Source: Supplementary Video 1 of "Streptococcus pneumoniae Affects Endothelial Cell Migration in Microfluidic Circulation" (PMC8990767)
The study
The authors grow primary human umbilical vein endothelial cells (HUVEC) in chambered silicone inlets on a gelatin-coated surface. Removing the inlet leaves a defined cell-free gap, about 500 µm wide, between two confluent layers. They use this assay to test what Streptococcus pneumoniae and its toxin pneumolysin do to endothelial wound healing, without flow and under flow.

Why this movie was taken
It belongs to the basic description of the assay. It appears to show untreated HUVEC without bacteria or flow; the caption does not say so, but the text cites the movie there. Green is the actin cytoskeleton (phalloidin-Alexa 488); blue is nuclei (DAPI). Single panel, confocal, 20x objective. The movie is built from eight images shown at one per second. No clock is printed; the static assay was followed for up to 24 h, and the images probably match its sampling times (0, 1, 2, 4, 6, 12, 18, 24 h), so intervals are likely unequal. This staining is done on fixed cells, so the images are probably different samples rather than the same cells followed live. Scale bar 100 µm.

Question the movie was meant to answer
How do the cell-free area and the endothelial cells around it look at successive times after the inlet is removed?

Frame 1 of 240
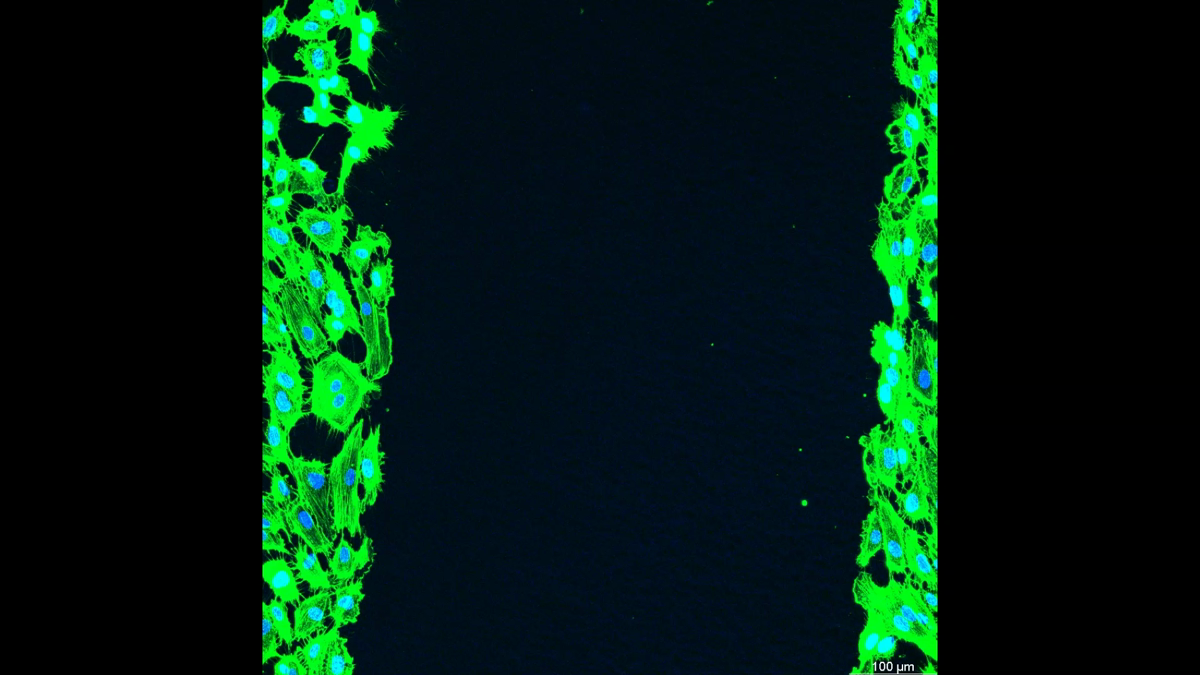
Two sheets of human umbilical vein endothelial cells face each other across bare gelatin, and the system being tested is their ability to rebuild a continuous lining. In a vessel, these cells form a monolayer held together by VE-cadherin junctions coupled to actin. When neighbours are lost, as other work shows, edge cells polarise toward the free space, push out Arp2/3-driven lamellipodia, grip the matrix through integrins and pull forward on contractile stress fibres, while followers stay attached through junctions. Because the inlet withholds space rather than crushing cells, the stimulus is mainly loss of contact, with little debris or wound damage. This apparently untreated series sets the baseline against which pneumolysin's effects can be judged.

Closure has not visibly begun, consistent with a sample fixed at or near inlet removal. No nuclei lie in the gap, which averages about 570 µm, wider than the nominal 500 µm. The cells look pulled back rather than poised to advance: short spikes ring many of them, and fine strands trail over bare gelatin beyond one margin like retraction fibres, so contraction on inlet removal or during fixation has probably widened the gap. One edge cell does reach out broadly, and a few carry ruffles. The sheets are far from sealed, with holes making up about a tenth of their area and thin actin-rich strands spanning between neighbours. Stress fibres show in some cells, but phalloidin is saturated in many others, so actin amount cannot be compared with other samples.

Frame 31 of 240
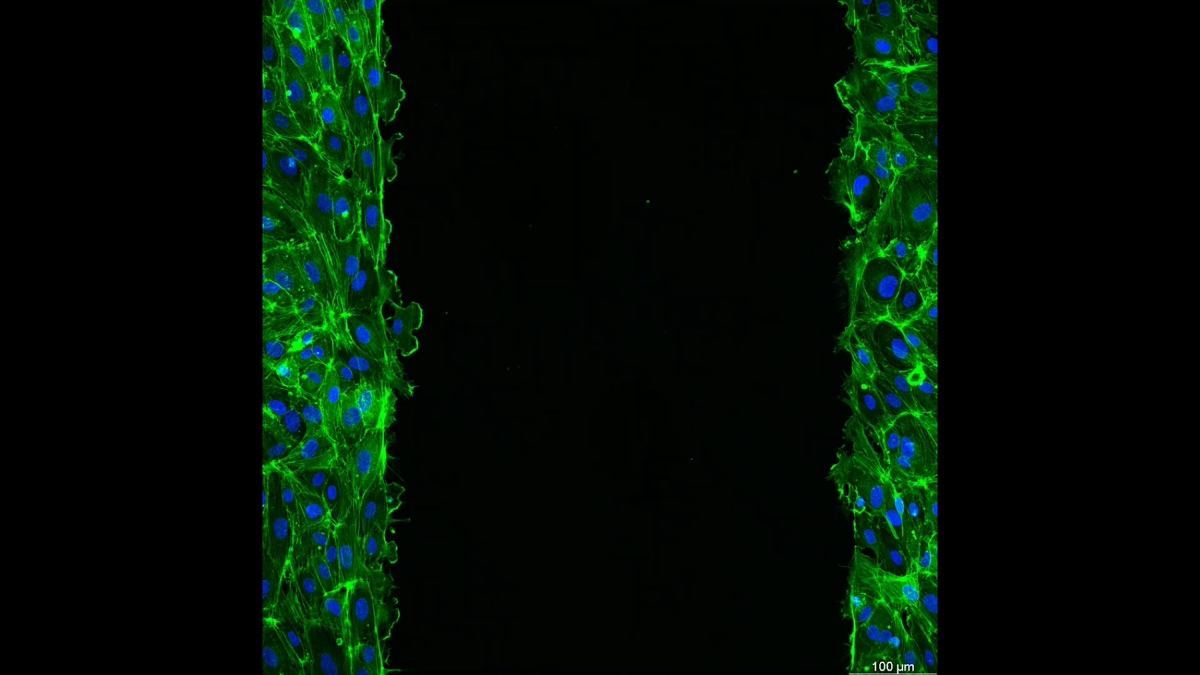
Edge cells have begun to crawl into the free space. Thin, fan-shaped lamellipodia with actin-rich rims now project from both margins, reaching roughly 10–40 µm. Rims like these usually mark Rac- and Arp2/3-driven actin assembly pushing the membrane forward. Nearly all nuclei remain behind the straight border that probably marks the inlet wall, so protrusion precedes movement of the cell body. One cell on the left has its nucleus beyond the margin and may be an early leader.

The gap averages about 505 µm, some 65 µm narrower than before, but most of that is probably not migration: the distance between the leading nuclei of the two sheets is also about 50 µm smaller, although the nuclei here have hardly left the border. This separate sample probably started narrower, or the previous one had shrunk back.

Thick actin cables run along much of the left margin, with lamellipodia extending past them. The cables are probably contractile and may be left over from cells lining up against the inlet wall; a purse string is possible, but the protrusions favour crawling.

The sheets are almost free of holes, which again may be a difference between fixed samples rather than healing. The weaker phalloidin signal need not mean actin loss, since the earlier staining was saturated.

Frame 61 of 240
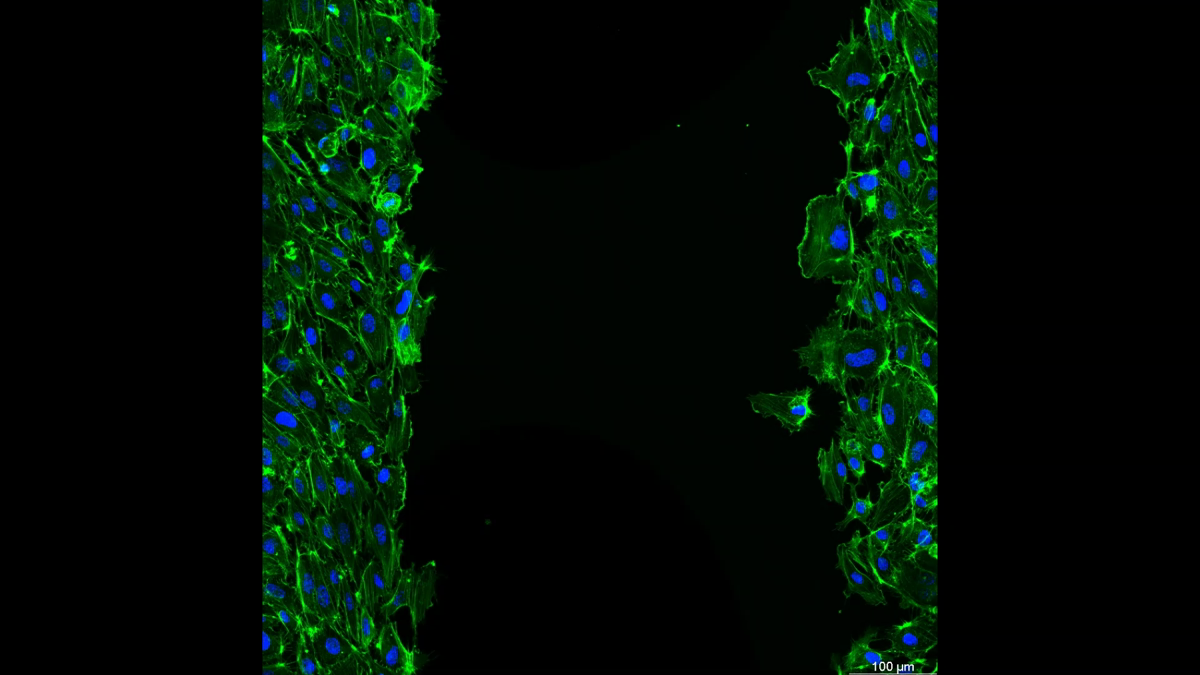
The edge cells now appear to be moving their bodies as well as their fronts, the step that turns protrusion into closure. The space between the sheets is roughly 40 µm narrower, at about 470 µm, and the leading nuclei of the two sheets are closer by the same amount, although starting widths could differ between separately fixed samples.

On the right, a broad cell spreads a large lamellipodium into the gap with its nucleus set toward the sheet, a typical migratory polarity. Another cell stands free, its thin front pointing into the gap and dense actin around its rear nucleus; it has probably lost its junctions and is crawling alone. The right margin is therefore ragged, while the left advances more evenly.

The left margin's long actin cables are absent, replaced by short spikes and ruffles, which further weakens a purse-string explanation. Many slits separate cells in both sheets, so junctions may be loosening as cells pull forward, but fixation shrinkage or sparser seeding could also produce them.

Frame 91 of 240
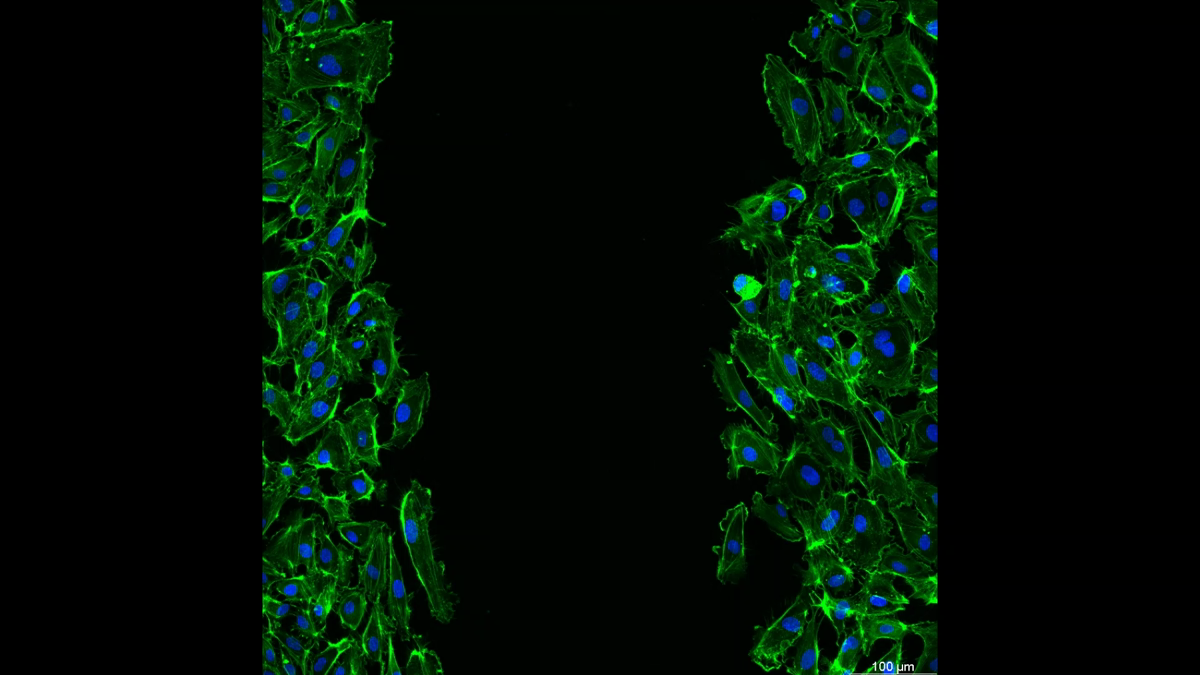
Closure continues, now with the edge breaking up into loosely connected individuals. The space between the sheets is roughly 70 µm narrower, about one cell width, although the framing has shifted, so how much each side advanced cannot be read.

Both margins are now ragged: long cells stand partly or wholly apart from their neighbours, and many lie along the edge rather than pointing into the gap. They may be turning, or migrating with weak direction once junctional guidance from followers is lost.

Wide openings also separate cells behind the margin, particularly on the right, where cells look broader and nuclei sparser. Cells are probably spreading to cover more gelatin, with thin actin-rich processes between some neighbours suggesting that junctions are under strain. Lower seeding density in this sample could look the same.

One rounded, actin-dense cell at the right edge may be dividing or detaching; its nucleus shows no clear mitotic figure. Closely paired nuclei deeper in the sheet could mean recent division or binucleate cells, so proliferation remains unproven.

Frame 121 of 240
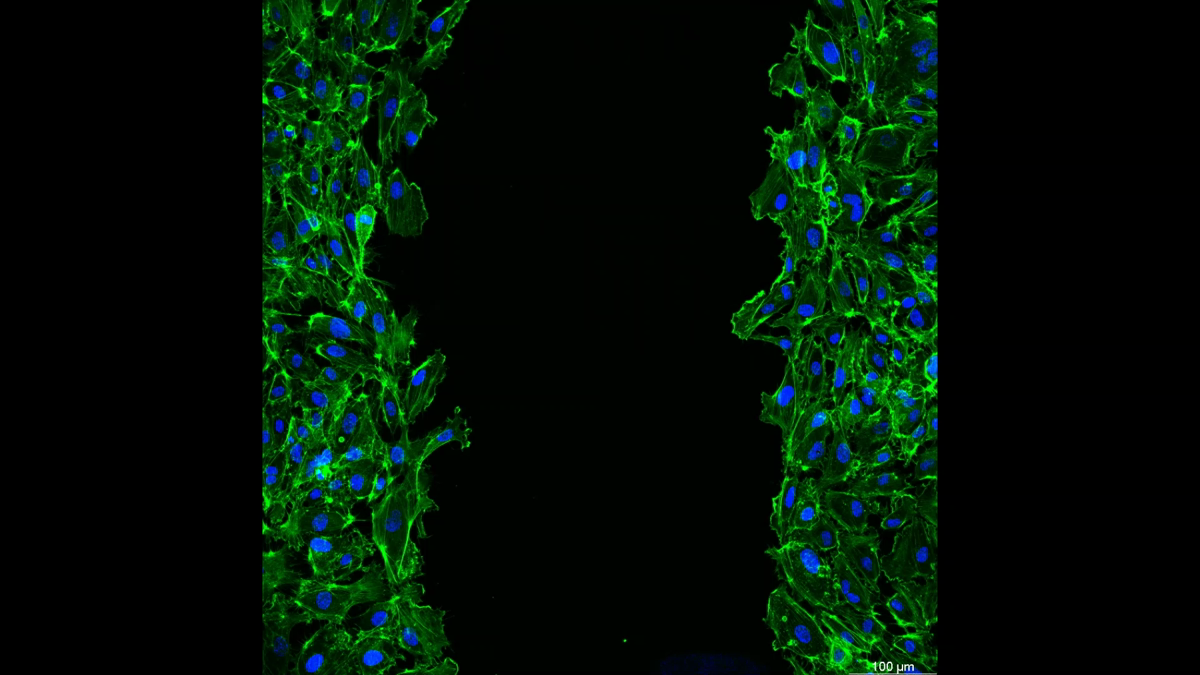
The gap has not narrowed measurably since the last sample, at roughly 380–400 µm across, but the endothelium beside it is more cohesive. If this is the 6 h sample, a true pause is possible; variation between fixed samples in seeding and starting width could equally hide slow advance.

Both sheets hold more, smaller and closer-packed nuclei, with fewer large openings between cells. Division could contribute, but I see no clear mitotic figure, and denser seeding is simpler. The break-up into individuals I described earlier therefore looks more like a feature of that sparser sample than a stage of closure.

Advance is now local. On the right, a small group projects together, its front fringed with ruffled actin and several nuclei close behind, resembling a leader with followers. On the left, one cell reaches out with a ruffled tip while its long tail remains attached to the sheet. Such attachments probably let cells pull neighbours forward through junctions, though no displacement can be followed here.

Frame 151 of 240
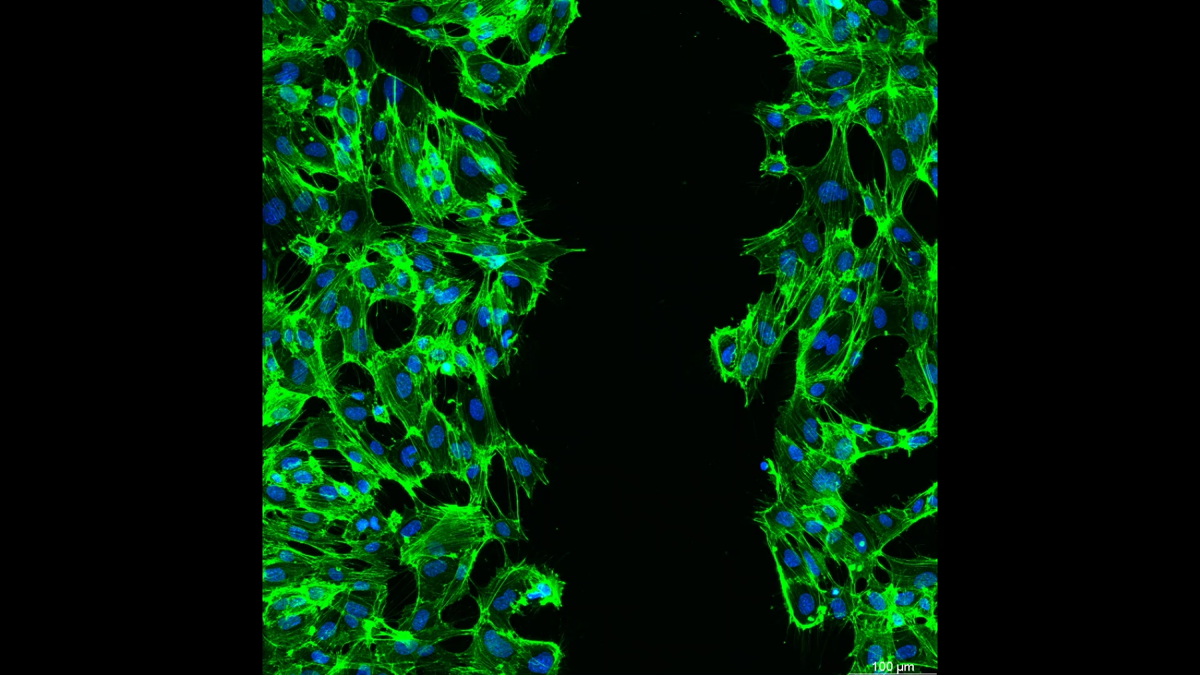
The endothelium has advanced substantially, and the advancing sheets now look mechanically strained. The gap averages roughly 260 µm, about 130 µm narrower than before. If these are the 6 and 12 h samples, each margin moved about 10 µm/h, although separate samples may have started at different widths. Several rows of nuclei back the fronts, so whole groups have probably moved, with spreading and perhaps division helping; I see no clear mitotic figure. Nuclei are about a quarter longer than in the previous sample, as flattening under tension could produce, but a true magnification difference would also shift the width, since the scale bar is drawn at the same length in each image.

Stress fibres are thicker and many neighbouring cells align them, converging on actin-dense contacts, as expected if actomyosin tension passes through junctions. Brighter staining alone could be a labelling or gain difference. Rounded holes with concave, actin-lined borders open behind both fronts. Fine strands crossing some resemble retraction fibres, suggesting that cells pulled back from covered gelatin. Such holes amid many nuclei argue against sparse seeding as the main cause of openings, but they take up about a tenth of the sheets, no more than at time zero, so they need not result from the advance.

The margins bear spikes and one long, thin process more than broad lamellipodia.

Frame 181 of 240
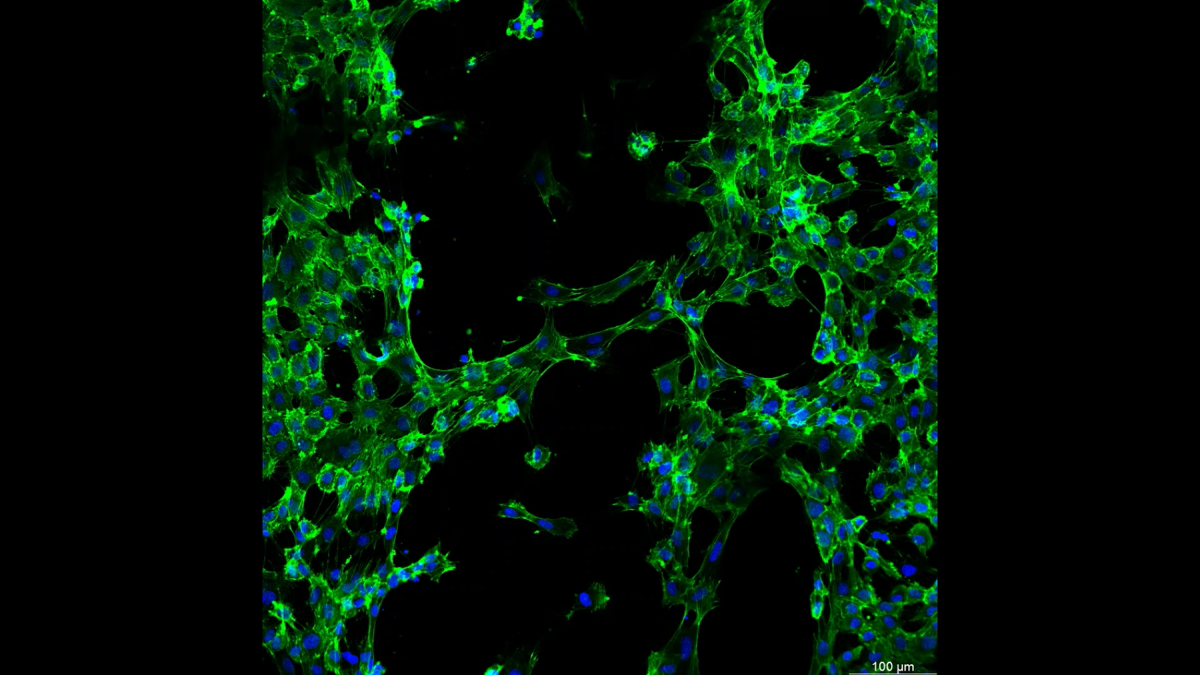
The endothelium now spans the gap, by a bridge rather than by even advance of two fronts. A tongue several cells wide leaves the left sheet and tapers to one or two elongated cells that meet the right sheet, their stress fibres running along the span. Contact has probably let new junctions form and carry tension, but phalloidin cannot show VE-cadherin. Beside the bridge the sheets remain roughly 210–360 µm apart, mostly over 300 µm on one side, so much of the front shows no gain over the previous sample. With large holes in the sheets as well, about half the field is uncovered, against a little over 40% before.

Actin bundles line the concave edges where the bridge joins the left sheet. In other epithelia, concave edges favour purse-string contraction and convex ones crawling [PMC12527913], so that mechanism, which I discounted earlier, may act locally here.

Single cells and small clusters lie in the gap. Some are spread and elongated, probably migrants; others are rounded, and compact nuclei with little actin around them sit in the gap and along the left margin, so some cells may be detaching or dying. Large holes on the right suggest cells are pulling into cords.

Nuclei have about half the area seen in the previous sample and are twice as dense per covered area. Tighter packing could do this, but a field imaged at about 0.7 times the magnification would give just this pair of changes; the gap would then be wider still.

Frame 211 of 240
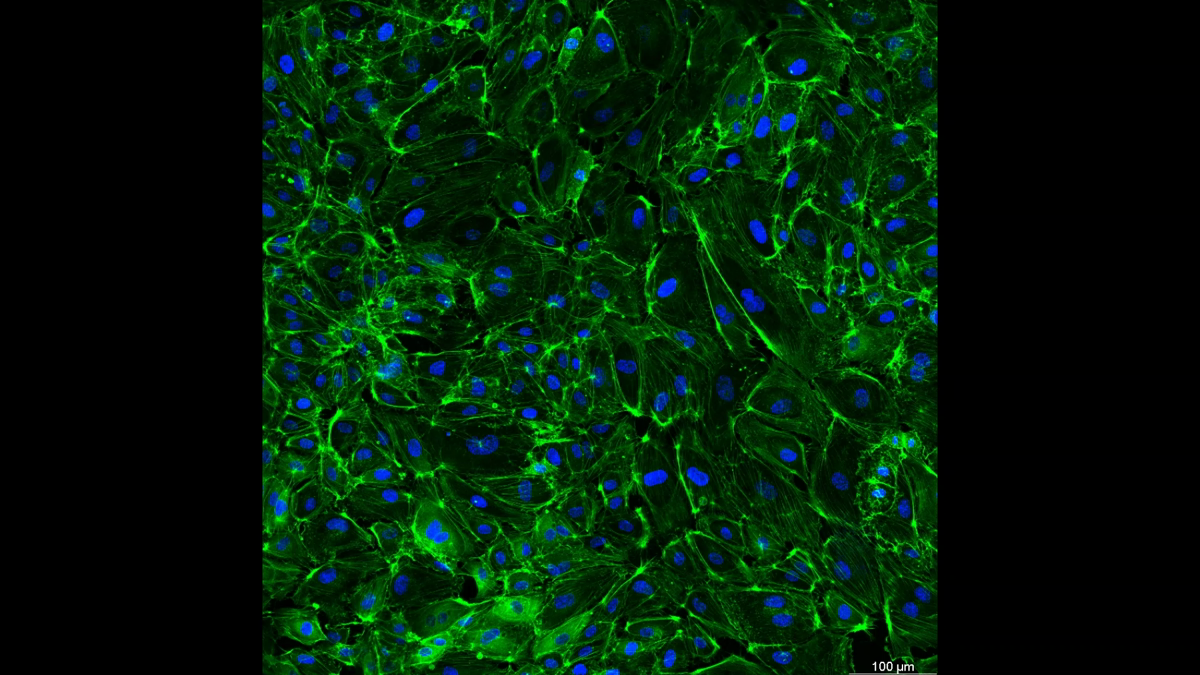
The endothelium now covers the former gap, and no free edge remains to mark where the sheets met. If this is the 24 h sample, the 210–360 µm still open beside the bridge at 18 h would need each margin to advance about 18–30 µm/h, faster than my earlier estimate, so differences between samples probably exaggerate the final step.

Spreading probably did much of the covering: nuclear density, near 480 per mm², is lower than in most of the earlier sheets, and many cells in the centre and to the right are broad and flat. The largest nuclei lie on the right, about 230 µm² against about 160 µm² elsewhere. Some nuclei are paired or lobed, but without clear mitotic figures the contribution of division stays uncertain.

Actin is now largely in borders and fine stress fibres, as expected when contact inhibition replaces protrusion. The borders are still jagged, with small slits between neighbours, so barrier function may lag behind coverage; phalloidin cannot test this. The cord-like pattern I suggested earlier is absent, so it was either transient or peculiar to that sample.

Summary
Endothelial cells restore a lining by crawling into free space while junctions tie them to followers and transmit actomyosin tension. Assuming the inferred sampling times, two sheets initially faced a gap of about 570 µm, with holes and signs of retraction rather than advance (0 h, frame 1). Edge cells then extended actin-rimmed lamellipodia across a gap of about 505 µm (1 h, frame 31), though most of that narrowing is probably a different starting width. Cell bodies followed, with one cell detached (about 470 µm, 2 h, frame 61). The gap narrowed to about 390–410 µm by 4 h and looked similar at 6 h, where small groups led locally (frames 91–121). At 12 h whole sheets had advanced, leaving about 260 µm, with thick, aligned stress fibres and holes behind the fronts (frame 151). A multicellular bridge joined the sides at 18 h, beside stretches still 210–360 µm wide (frame 181). By 24 h cells, many of them broad and flat, covered the gap, leaving only small slits (frame 211). Crawling and spreading probably did most of the work; division remains unproven, and density differences probably reflect separate fixed samples.

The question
The movie answers this partly. The cell-free area begins wide (frame 1), narrows behind protruding and then ragged margins (frames 31–121), shrinks markedly (frame 151), is bridged locally (frame 181) and is covered without a visible seam (frame 211). Coverage does not rise steadily: roughly 77, 66, 62, 57, 54 and 42% of the field is uncovered in the first six samples, but about half in the seventh, before nearly none in the last. The surrounding cells change from patchy, spiky sheets, through edge lamellipodia and strained, perforated sheets, to a nearly continuous layer. Rates are not secure, because times are inferred, starting widths may differ and no cell is followed. Nuclei are unusually large at 12 h and small at 18 h under the same drawn scale bar, so the magnification of those samples is also uncertain. The apparent 4–6 h pause and rapid final closure may be sample effects. Coverage also does not prove a restored barrier.

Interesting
First, rounded, actin-lined holes open among many nuclei at 12 h (frame 151) and larger ones at 18 h, but are nearly gone at 24 h. Pulling may outpace junction strength during advance. Yet holes take a similar tenth of the sheets at 0 h (frame 1), before any advance, so handling or fixation may open them too. I am moderately sure of tension, less sure the holes arise from migration or heal. Live imaging of actin and VE-cadherin, with ROCK inhibition or laser ablation, would test this.

Second, the bridge's concave, actin-lined edges (frame 181) suggest that closure switches locally from crawling to purse-string contraction, as concave edges favour in other epithelia [PMC12527913]. Confidence is low, from one sample. Phospho-myosin staining and cutting the cables live would test it.

Third, broad cells with large, lobed or paired nuclei occur at the front (frame 61) and in the closed sheet (frame 211). They may be polyploid, binucleate or senescent cells suited to covering area; in regenerating zebrafish epicardium, large polyploid cells form the leading edge and arise under tension [PMC6463056]. The nuclei are clear, but their role is a guess. DNA content, EdU, senescence markers and live tracking would test it.

